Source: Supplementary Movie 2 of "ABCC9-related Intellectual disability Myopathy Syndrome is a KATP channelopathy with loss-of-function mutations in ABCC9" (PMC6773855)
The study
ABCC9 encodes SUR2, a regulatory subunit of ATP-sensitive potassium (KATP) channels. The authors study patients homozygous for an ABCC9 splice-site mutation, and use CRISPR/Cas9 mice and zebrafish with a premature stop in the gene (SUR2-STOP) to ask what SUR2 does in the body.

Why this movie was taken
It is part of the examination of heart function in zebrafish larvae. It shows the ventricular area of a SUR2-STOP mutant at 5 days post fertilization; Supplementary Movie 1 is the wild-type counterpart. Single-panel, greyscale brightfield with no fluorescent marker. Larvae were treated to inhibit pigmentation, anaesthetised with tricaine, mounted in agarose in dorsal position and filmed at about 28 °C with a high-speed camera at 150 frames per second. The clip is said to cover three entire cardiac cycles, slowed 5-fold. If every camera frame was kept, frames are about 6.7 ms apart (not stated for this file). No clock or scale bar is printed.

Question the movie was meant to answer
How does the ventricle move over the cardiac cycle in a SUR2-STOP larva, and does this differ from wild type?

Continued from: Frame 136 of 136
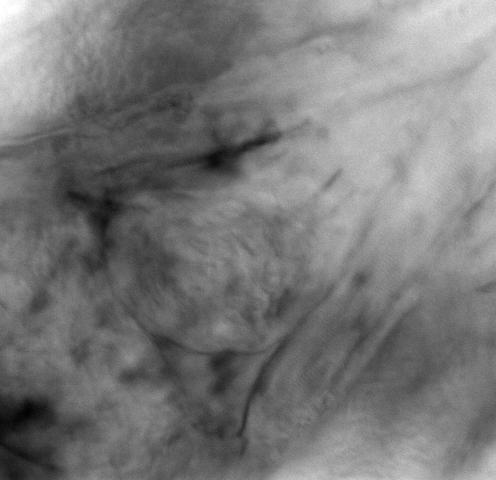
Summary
The SUR2-STOP ventricle completes about three cycles of contraction and refilling, each about 45 frames long. If every camera frame was kept, that is roughly 300 ms per beat, or 200 beats per minute. Contraction is drawn out and uneven. The lower border pulls in first (done by about frames 8, 53 and 99) while the side wall by the pigment-like cell bulges outward. The side wall, the upper part of the chamber and the fold-facing margin then follow, fastest at about frames 8–15, 53–60 and 99–107. The smallest profile comes at about frames 21, 65 and 110, some 110–140 ms after inward movement starts, and is held for about 40 ms.

Refilling has two steps: a slow outward movement of the lower wall (about frames 27–37, 72–82 and 117–128), then a quick widening, probably driven by the atrium (about frames 38–43, 83–88 and 129–134). The quick step supplies roughly two thirds of the in-plane re-expansion. The clip ends full at frame 136, much as it began.

Presumably, calcium entry makes cardiomyocytes shorten, and its removal lets the wall yield to blood. KATP channels, known to link ATP supply to membrane voltage, could influence this cycle directly or through vascular load. Voltage, calcium, valves and ejection are not visible.

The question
The mutant ventricle moves in a regular, coordinated way: contraction that sweeps from the lower border to the side wall, a short hold, slow refilling and a fast late widening, with no skipped beat or obvious arrhythmia. Frames 1, 46 or 136 against 21, 65 or 110 show full and contracted profiles; 39–42, 84–87 and 129–134 show late filling.

Compared with the wild-type movie, this ventricle moves less and beats more slowly. By the same measure of tissue movement, its in-plane shortening is roughly 55–65% of the wild type's, and the wild-type beat is 38 frames (about 250 ms, near 235 per minute). This agrees with the authors' caption, which notes reduced contractility in the mutant. The wild-type ventricle also refills almost entirely in one abrupt step, without the mutant's slow early phase.

The comparison has limits: one larva of each kind, lying at different angles, with the mutant ventricle partly hidden and no volume measurement. The measure underestimates absolute shortening, so only the ratio is useful, and it is not an ejection fraction. Tricaine lowers heart rate and wall motion in zebrafish embryos (PMC2291041), so unequal anaesthesia could add to the difference. Neither movie shows whether muscle, load or filling is the cause.

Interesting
The walls do not move together. The side wall is farthest out when the lower border is already in (frames 8, 53 and 97–99), and it finishes contracting about 80 ms later. The order repeats in every beat, so it is certain; its cause is not. Uneven activation, regional load or a turning heart could give it. Light-sheet imaging of both chambers with voltage or calcium reporters, in mutants and siblings, would separate these.

Interior streaks sharpen with the fast fill and fade as the chamber contracts (from about frames 42, 87 and 132). The wild-type ventricle becomes granular at the same phase, right after its abrupt fill. Entering blood cells are therefore the likelier source; trabeculae tightening before the wall shortens is less likely but not excluded. Labelled blood cells and trabeculae would test it.

A dark wedge by the fold builds as the lower wall starts outward and thins as the ventricle widens (about frames 28–42, 73–87 and 118–132). Its thinning fits an atrium emptying. Its late onset fits less well: in the wild type the chamber beside the ventricle, probably the atrium, darkens throughout ventricular contraction and clears only at the fast fill. Displaced tissue is thus a serious alternative. An atrial reporter would identify it, and comparing slow and fast filling fractions across many larvae would show whether SUR2 loss changes them.

